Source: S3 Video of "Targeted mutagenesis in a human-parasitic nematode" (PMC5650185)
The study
The authors work with the skin-penetrating parasitic nematode Strongyloides stercoralis. They inject CRISPR-Cas9 components against the muscle gene unc-22 (twitchin) into the gonad of free-living adult females, collect the progeny as infective third-stage larvae (iL3s), and examine their movement and genotype.

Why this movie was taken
It is the wild-type reference for the crawling assay, to be compared with larvae from injected mothers. The label in the frames reads "wild-type iL3". It is a single-panel, greyscale, transmitted-light view through a dissecting microscope, with no fluorescent marker. For this assay, 3-5 iL3s were placed on an agar chemotaxis plate in a 5 µl water drop, which was left to dry; after 10 min of acclimation each larva was recorded once, for 20 s, and its movement measured with tracking software. No clock is printed, and the playback speed and exact length of this clip are not stated. Scale bar 1 mm.

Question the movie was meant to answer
How does a wild-type infective larva move on an agar surface, in terms of its path, speed and body shape over time?

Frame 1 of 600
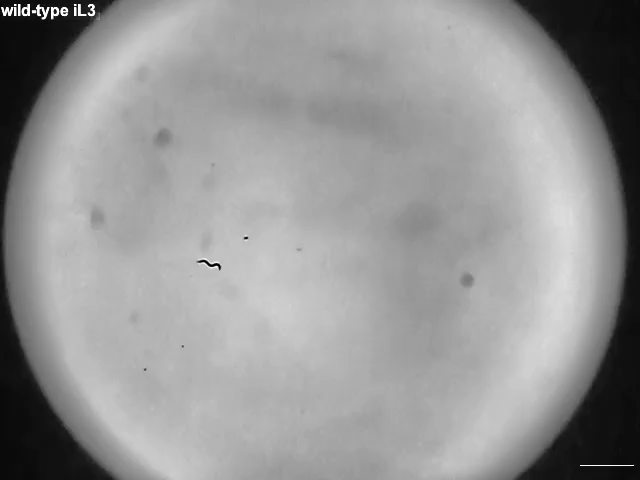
A single infective third-stage larva of *S. stercoralis* lies on the agar with its body bent into alternating dorsal and ventral curves, the posture of a crawling nematode. It holds about three alternating bends, or roughly one and a half waves, and the bend at one end is much sharper than the rest. Its ends are about 0.45 mm apart and its full length along the body is about 0.54 mm, as expected for this slender, non-feeding, host-seeking stage.

In nematodes generally, the larva lies on its side on agar, and motor neurons contract body-wall muscle on one face while the opposite muscle relaxes. The pressurised body and elastic cuticle resist shortening, so contraction bends the animal. Bends passed from head to tail push against the surface film and drive the body forward. Twitchin, the giant protein encoded by *unc-22*, sits in the muscle sarcomere and regulates contraction and relaxation; in *C. elegans*, its loss makes muscle twitch and disrupts movement.

This larva has intact twitchin, so its path, speed and body shape set the baseline for progeny of injected mothers. Its smooth curves suggest coordinated muscle tone, but one still frame cannot show whether the wave is travelling, which end is the head, or whether twitching is absent.

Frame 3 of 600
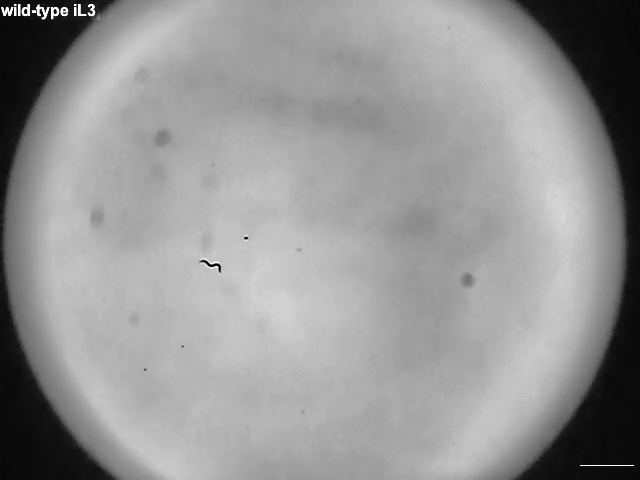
The larva is crawling. One end advances by roughly 0.05 mm, about a tenth of its body length, deepening the bend at its tip, while the opposite end is drawn forward by a similar distance along the line the body already occupied. Specks on the agar stay still, so this is the larva's own movement and not drift of the plate.

The advancing, strongly curved end is probably the head. In other nematodes, head and neck muscles set each new bend during forward crawling and the rest of the body follows through it. Reverse crawling would look similar over so short a step, so the identification stays provisional.

The middle curves largely hold their place on the agar as the body slides through them, suggesting good grip with little sideways slip. The change is smooth and shows no jerk, but it is too brief to exclude twitching or to give a reliable speed.

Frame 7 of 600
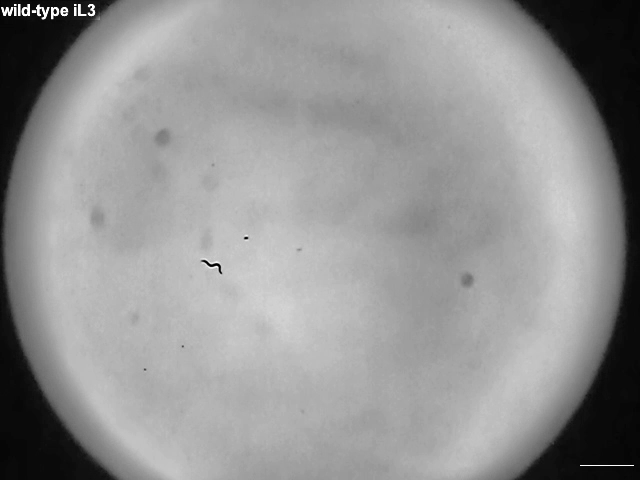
The larva keeps crawling in the same direction, and its bends are passing backward relative to its body. The leading tip gains about 0.03-0.04 mm and the trailing tip follows by a similar amount. The small hook at the trailing end has straightened as that end was drawn through the last curve, while the middle bends stay almost fixed on the agar.

This fits a travelling wave of alternating dorsal and ventral muscle contraction, with each bend leaving at the rear as the body slides past it. The leading tip now points slightly more outward, perhaps as head and neck muscles begin the next, opposite bend. Continued travel this way modestly favours that end as the head, but a sustained reversal is not excluded.

If the 600 frames are the full 20 s at normal speed, the larva is moving at very roughly 0.2-0.3 mm/s. No twitch is visible, though fine tremor would be hard to resolve at this magnification.

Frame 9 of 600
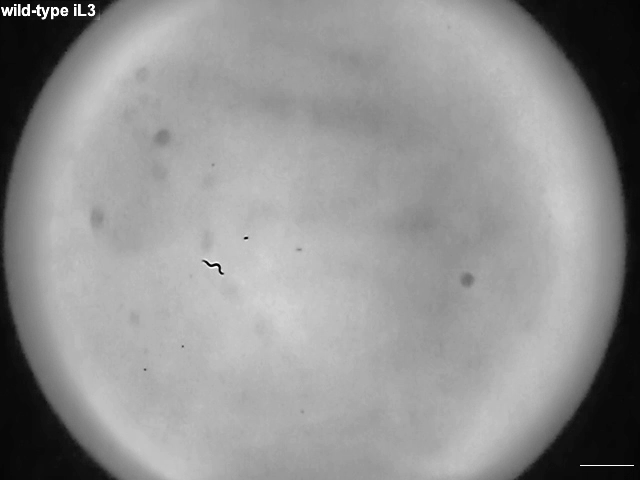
The larva is starting its next body bend at the leading end. That tip has swung outward, so a short counter-curve now follows the strong bend just behind it, which confirms the turn suspected in the last note. Head and neck muscles on the opposite face are probably now contracting while those that made the previous bend relax. New bends arising at the leading end are what forward crawling predicts, but a backward-crawling nematode starts its bends at the tail, so head identity remains provisional.

The rest of the body follows: leading and trailing tips each shift by about 0.02-0.03 mm, while the middle curves stay nearly fixed on the agar, again suggesting little slip.

The steps since frame 1 are even, about 0.02 mm each time the image changes. After the first frames each image is held for about three frames, so rates taken between neighbouring frames mislead. Counted per new image, the larva moves at roughly 0.2 mm/s if playback is real time, at the low end of the earlier 0.2-0.3 mm/s.

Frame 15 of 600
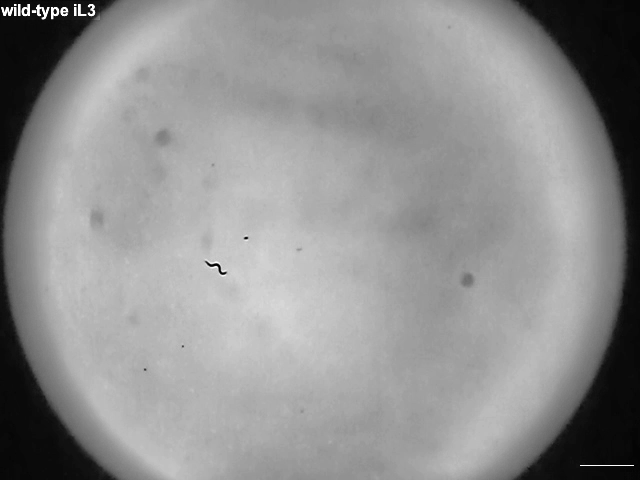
The larva has turned the slight outward swing of its leading tip into a full new body bend. The tip sweeps steadily round until it curls back toward the other face, while the bend made before it now lies farther back along the body. Muscle on the face inside the new curve is probably shortening as the opposite face relaxes. In *C. elegans*, stretch sensing by B-type motor neurons helps pass the bending wave from front to rear [PMC10374624]; a similar relay could operate here, though this movie cannot test it.

Both ends advance by about 0.05 mm and the middle bends barely shift on the agar, so the larva still turns bending into travel with little slip. Its end-to-end span stays near 0.46 mm. If playback is real time, this interval gives roughly 0.22 mm/s, in line with the first steps. The bend grows smoothly with no visible jerk, as expected with intact twitchin.

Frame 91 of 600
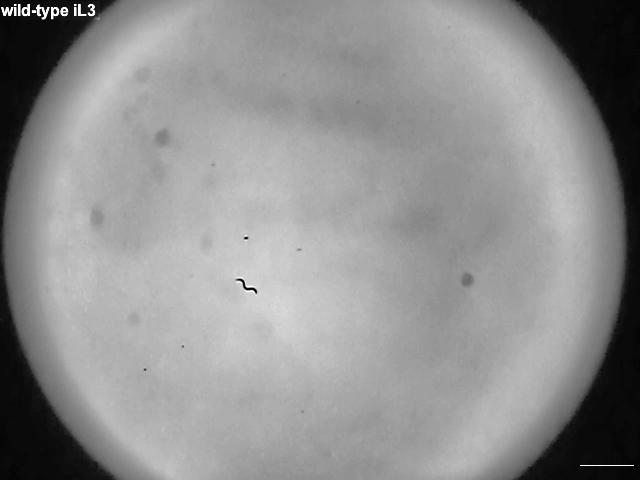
The larva keeps one steady crawling rhythm and travels about 0.66 mm along a nearly straight path, somewhat more than its own body length, without a pause or reversal. Its leading tip swings repeatedly to one face and then the other, through about two and a half full cycles of roughly 30 frames each, while the body keeps its run of alternating curves. Each bend appears first at the leading end and reaches the rear about one cycle later. Dorsal and ventral muscle are presumably taking turns contracting, and because successive bends balance, the larva weaves without turning much.

Such sustained travel in one direction strengthens the case that the leading end is the head, because reversals in other nematodes are usually brief.

If playback is real time, the cycle runs at about 1 per second and net speed is about 0.26 mm/s, slightly above the first steps. Progress is even throughout, and the wave stays regular with no visible twitch, as expected with intact twitchin, though rapid tremor could still escape detection.

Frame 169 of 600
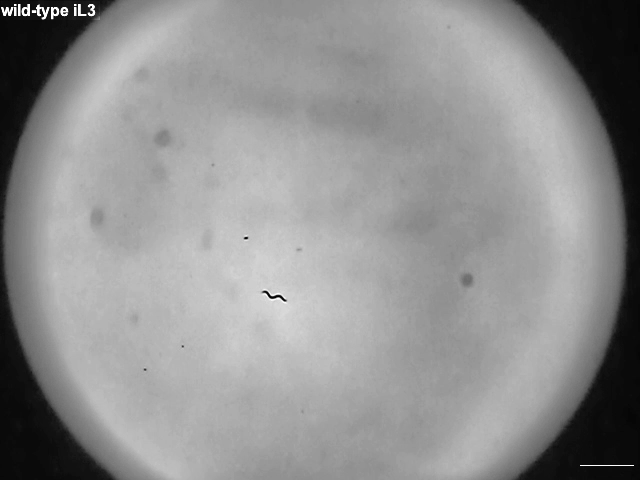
The larva slows and turns, then resumes its usual crawl, never stopping or reversing. Early in the interval the leading end swings unusually far to one face and makes a sharp bend there. The undulation then under way stretches to about 39 frames, speed falls for a moment to roughly 0.13-0.16 mm/s near frames 111-118 if playback is real time, and the path veers by almost 20° toward the face of that sharp bend. The new heading is then held, so this is a real change of course and not only the rocking of the body within a stroke.

A stronger contraction of neck muscle on one face would produce such a turn. In *C. elegans*, head motor neurons that sense and control neck bending keep forward crawling on course, and without them the worm circles [PMC6010301]. Nothing here identifies a sensory cue.

The next cycle takes about 32 frames and speed recovers to about 0.25 mm/s. Over the interval the larva gains about 0.54 mm in a little over two cycles, averaging 0.21 mm/s. Each cycle still carries it about 0.25 mm, so the slowing reflects a slower stroke more than lost grip. There is no visible twitch, and the longer unbroken run further supports the leading end being the head.

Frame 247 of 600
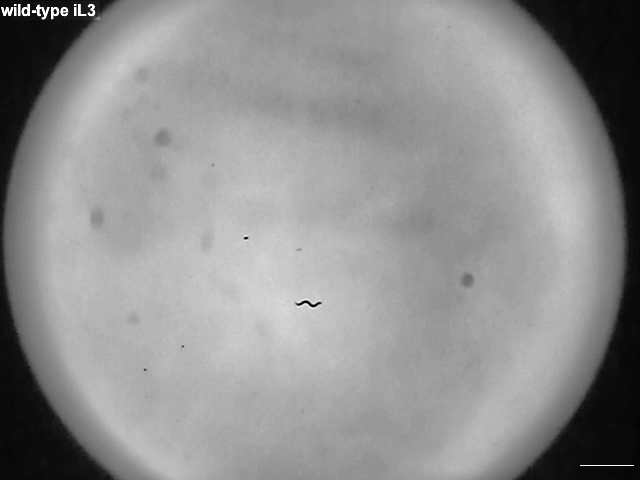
The larva keeps up its forward crawl, covering about 0.65 mm, more than one body length, without a pause or reversal. Its leading tip swings from face to face through about two and a half cycles of roughly 31 frames, and bends remain present along the whole body. This suggests that dorsal and ventral muscle are still alternating and that the wave is still being relayed to the rear.

Progress is even. If playback is real time, net speed is about 0.25 mm/s, so the slower previous interval was a passing change and not fatigue or a lasting slowdown.

The end-to-end axis rocks by roughly 10-20° within the undulation cycle, but the path itself keeps the heading set by the last turn and near the end bends a few degrees further the same way. The turn therefore outlasted several strokes, as steering would and stroke phase alone would not.

No twitch or stalled bend is visible, consistent with intact twitchin.

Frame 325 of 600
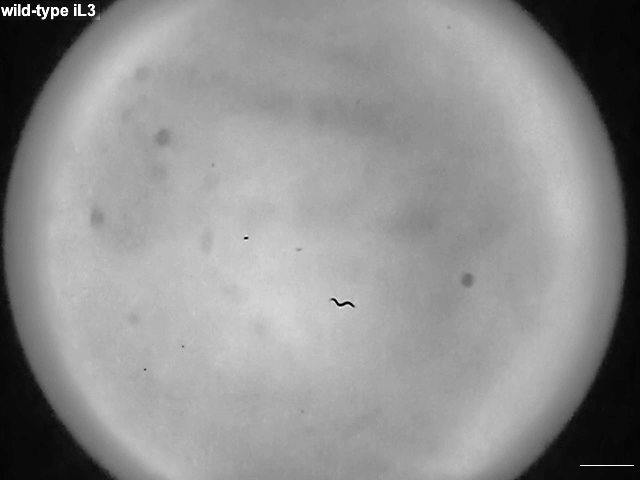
The larva steers again, first one way and then back, while crawling forward about 0.63 mm through nearly two and a half cycles. Around frames 265-275 its leading end makes an especially deep bend toward the same face as at the earlier turn, and the path veers about 10° further that way. Near frame 290 it makes an equally deep bend toward the opposite face, and the path begins to swing back. Neck muscle on one face and then the other is probably contracting more strongly than usual, though the movie cannot say whether a cue or internal variation drives it.

The larva slows during these deep bends to roughly 0.2 mm/s if playback is real time, and one cycle lasts about 38 frames. Its end-to-end span shortens slightly as the deep bend passes along the body. From about frame 300 it returns to 0.27-0.30 mm/s with shallower bends. A deep bend probably takes longer to form and directs less of the body's motion straight ahead.

The stroke still carries the larva about 0.26 mm per cycle. It has now covered about 2.6 mm without a visible reversal, averaging about 0.24 mm/s. No twitch is visible.

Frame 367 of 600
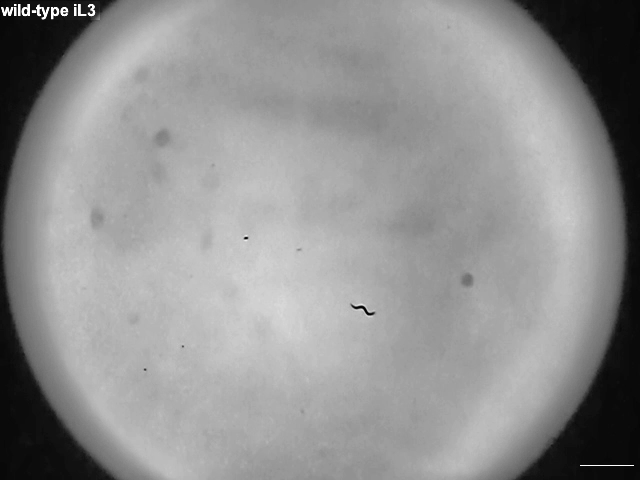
The larva completes nearly one and a half further crawling cycles, still travelling with its presumed head in front. Its leading tip points to one face, curls toward the other, swings back into an ordinary bend and is curling over again by the end. Dorsal and ventral neck muscles are probably trading contraction in turn, each bend being relayed to the body behind.

The larva gains about 0.39 mm, with both ends advancing almost equally and no lasting change in end-to-end span. Thrust is therefore carrying the whole body forward, with no lag at the rear. If playback is real time, this is about 0.28 mm/s with a cycle of about 29 frames, at the fast end of the range already seen, so there is still no sign of fatigue.

The body axis rocks by some 15-20° within the cycle. Beneath that rocking, the path goes on swinging back by about 10°, so the correction begun in the last interval continues here and largely undoes the second veer. No twitch, pause or reversal is visible, as expected with intact twitchin.

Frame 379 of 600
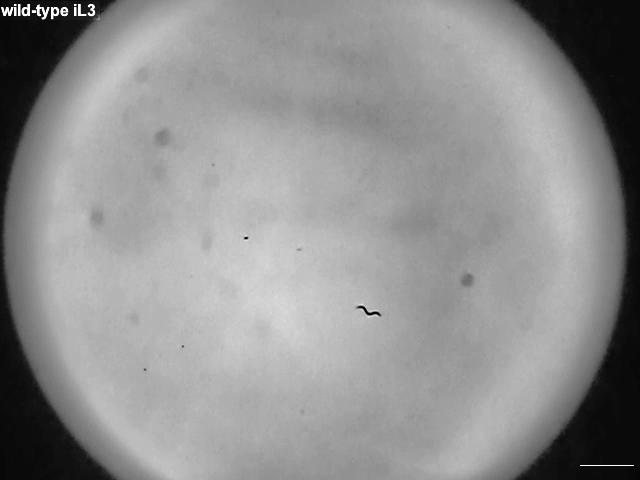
The larva reverses the bend at its leading end, handing over from muscle on one face of the head and neck to muscle on the other. The tip begins curled toward one face, straightens over roughly six to ten frames, and by the end dips toward the opposite face. This takes about 12 frames, or two fifths of an undulation, and fits the rhythm of roughly 30 frames per cycle.

Meanwhile, the two middle bends stay within a pixel or two of their places on the agar, although both ends advance by about 0.12-0.14 mm. The body is therefore sliding through its own curves: the trailing end, which had angled up toward the rear bend, levels and is drawn into it. In body coordinates the bends move toward the tail at nearly the crawling speed, so little thrust is lost to slip.

With real-time playback, speed is still about 0.27 mm/s. The handover is smooth, with no visible twitch.

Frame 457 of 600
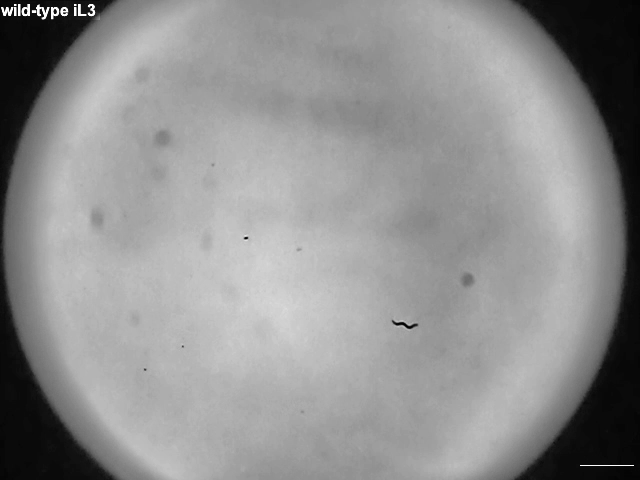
The larva crawls on without a pause or reversal, stroking slightly faster than through most of the earlier movie. It gains about 0.71 mm along a nearly straight path, in fairly even steps, or about 0.28 mm/s if playback is real time. Its leading end swings through about two and a half to two and three-quarter cycles, averaging 29 frames each, against 30-32 in most earlier stretches.

Each stroke still carries the larva about 0.24-0.30 mm, close to the spacing of its bends, which is about 0.27 mm. The extra speed thus probably comes mainly from faster alternation of dorsal and ventral contraction, with grip and wavelength little changed. The leading bends are also regular and moderate here, with none of the deep swings that went with slowing before. What sets the rate is not visible.

By the end the leading tip has swung to the opposite face, starting another bend. There is no visible twitch.

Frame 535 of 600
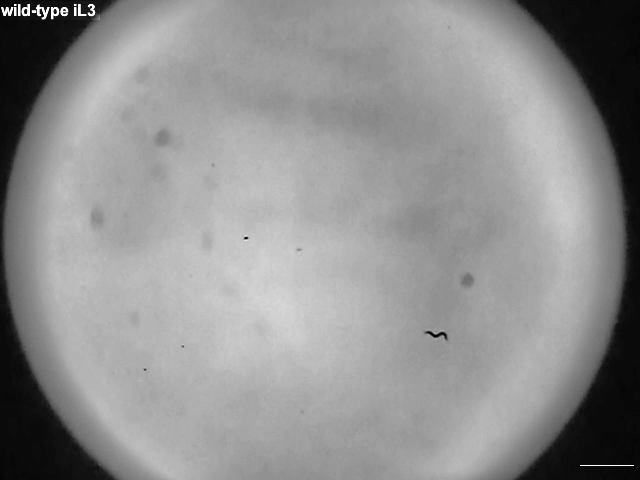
The larva keeps crawling with the same end in front, and its stroke and speed ease back slightly from the last stretch. It gains about 0.63 mm, or roughly 0.24 mm/s if playback is real time, with no pause or reversal. Its body returns to nearly the same shape after about 65 frames, two undulations of about 32 frames each, slightly slower than the 29 frames of the last interval.

Progress is less even than before. The leading end makes a deep bend near frame 470 and another, to the opposite face, near frame 514. Around the second, speed falls from almost 0.3 to about 0.18 mm/s for roughly ten frames and then recovers. Each cycle still advances the larva by about 0.26 mm, so grip on the agar seems preserved, and a deep neck bend probably just delays the stroke, though the first deep bend brought less slowing.

The body axis tilts progressively, then swings back as the leading tip lifts, mostly a stroke-phase change. By the end that tip has curled sharply toward the opposite face, deepening the front bend and slightly shortening the end-to-end span. No twitch or stalled wave is visible.

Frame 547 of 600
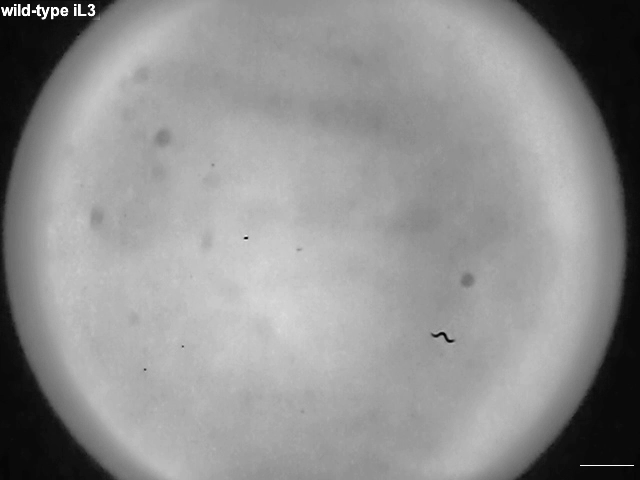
The larva hands the bend at its leading end from one face to the other again, passing the deep front curl of the last note back along its body. The sharply turned tip first opens outward, then levels and begins to lift toward the opposite face, leaving a fresh counter-bend just behind it. Head and neck muscles on the face that made the curl are probably relaxing as their opponents shorten. The handover takes about 12 frames, a little over a third of the roughly 32-frame cycle.

The curl becomes a bend that stays almost fixed on the agar, as does the one behind it, while the trailing end slides out of the rearmost curve. Both ends gain about 0.12-0.14 mm, and the span lengthens slightly as the tip uncurls. With real-time playback that is about 0.3 mm/s, though a pixel or two of error prevents calling it faster than before. No twitch or reversal is visible.

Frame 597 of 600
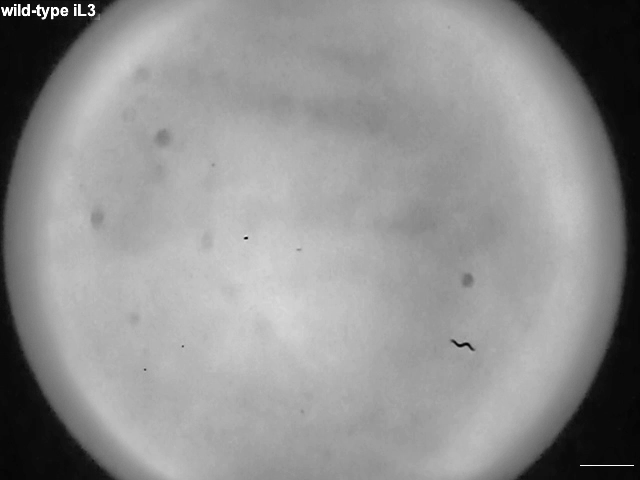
The larva ends the clip still crawling with the same end in front, completing about one and a half more undulations. Its leading tip dips toward one face, lifts toward the other, then dips again with nearly the same posture about 32 frames later. This supports the cycle of roughly 32 frames and suggests that dorsal and ventral neck muscles are still alternating regularly.

Both ends gain about 0.4 mm, or 0.24 mm/s if playback is real time, so the previous 0.3 mm/s was probably a short-interval fluctuation. Each cycle still yields about 0.26 mm. The deep front bend passes toward the tail and the next bend behind the head is shallower. The larva slows to about 0.19 mm/s for some ten frames around frames 552-561 before recovering, so slowing does not always go with a deep leading bend.

Across the clip, the larva covers about 4.9 mm at roughly 0.25 mm/s on a gently winding path, with no visible pause, reversal or twitch. This is the wild-type baseline from one animal; with only about ten new images per second in real time, fine or rapid tremor remains unresolved.

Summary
The larva crawls by passing alternating dorsal and ventral body bends from its leading end, presumably the head, to its rear. In nematodes generally, opposing body-wall muscles contract in turn against a pressurised body and elastic cuticle; bends pushing on the surface film produce thrust.

It is already crawling by frame 3. By frame 15, a slight swing of the leading tip has grown into a new bend, while older bends stay nearly fixed on the agar as the body slides through them. It then completes about 19 undulations averaging 31 frames each, every one carrying it about 0.26 mm. It travels straight at 0.26 mm/s through frames 15-91, then slows briefly and turns by almost 20° around frames 95-135, in a cycle of about 39 frames. It slows again around frames 264-299 with two deep, opposite leading bends, veering further and then back. It is fastest through frames 325-457, at about 0.28 mm/s and 29 frames per cycle, and finishes near 0.24 mm/s with short dips. It covers about 4.9 mm, with no visible pause, reversal or twitch. Speeds assume 600 frames represent 20 s; distances do not.

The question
This wild-type larva crawls forward in smooth, sustained undulations along a gently winding path. Averaged over long stretches, its heading varies by only about 10°, but cycle by cycle it ranges over about 40°. Path and body shape are answered clearly: about three alternating bends persist along the 0.54 mm body, arising in front and being left behind. Speed is answered partly: 4.9 mm is firm, but 0.25 mm/s depends on unstated playback timing. One animal cannot give the wild-type range, and with about ten new images per second, fine or rapid tremor would escape detection. The paper's companion clip of an *unc* F1 larva makes a clear contrast: that larva often moves back and forth, holds stalled bends and ends only about 0.8 mm from its start. This movie alone cannot show that twitchin causes the smoothness.

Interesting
1. Advance per cycle stays near 0.26 mm (varying by about 9%) while cycle length ranges from about 26 to 39 frames. The motor circuit may adjust rhythm while keeping wavelength stable, although speed follows advance per cycle almost as well as it follows rate. Confidence: moderate for the steady advance, low for its control. Test: track midlines across many larvae at a higher frame rate.

2. The larva never reverses, yet it changes course gradually. The clearest turns follow unusually deep leading bends toward the side of the turn, but other deep bends bring no lasting turn. This could be steering by unequal neck contraction, or chance. Infective larvae of this species are described as cruisers that crawl fast without host stimuli [PMC4133384], which would suit such a path. An earlier crawling assay excluded larvae that stopped [PMC4133384]; if that was done here too, the lack of pauses means less. Confidence: high for the path, low to moderate for steering. Test: longer tracks on uniform plates, then with host odour or warmth.

3. The larva tends to slow when its leading end bends deeply (near frames 107, 269-290 and 514), although not every slowing or deep bend matches. Deep bends may be head exploration that costs speed. Confidence: moderate for the tendency, low for its function. Test: relate neck curvature to speed and slip on agar of different stiffness and wetness.

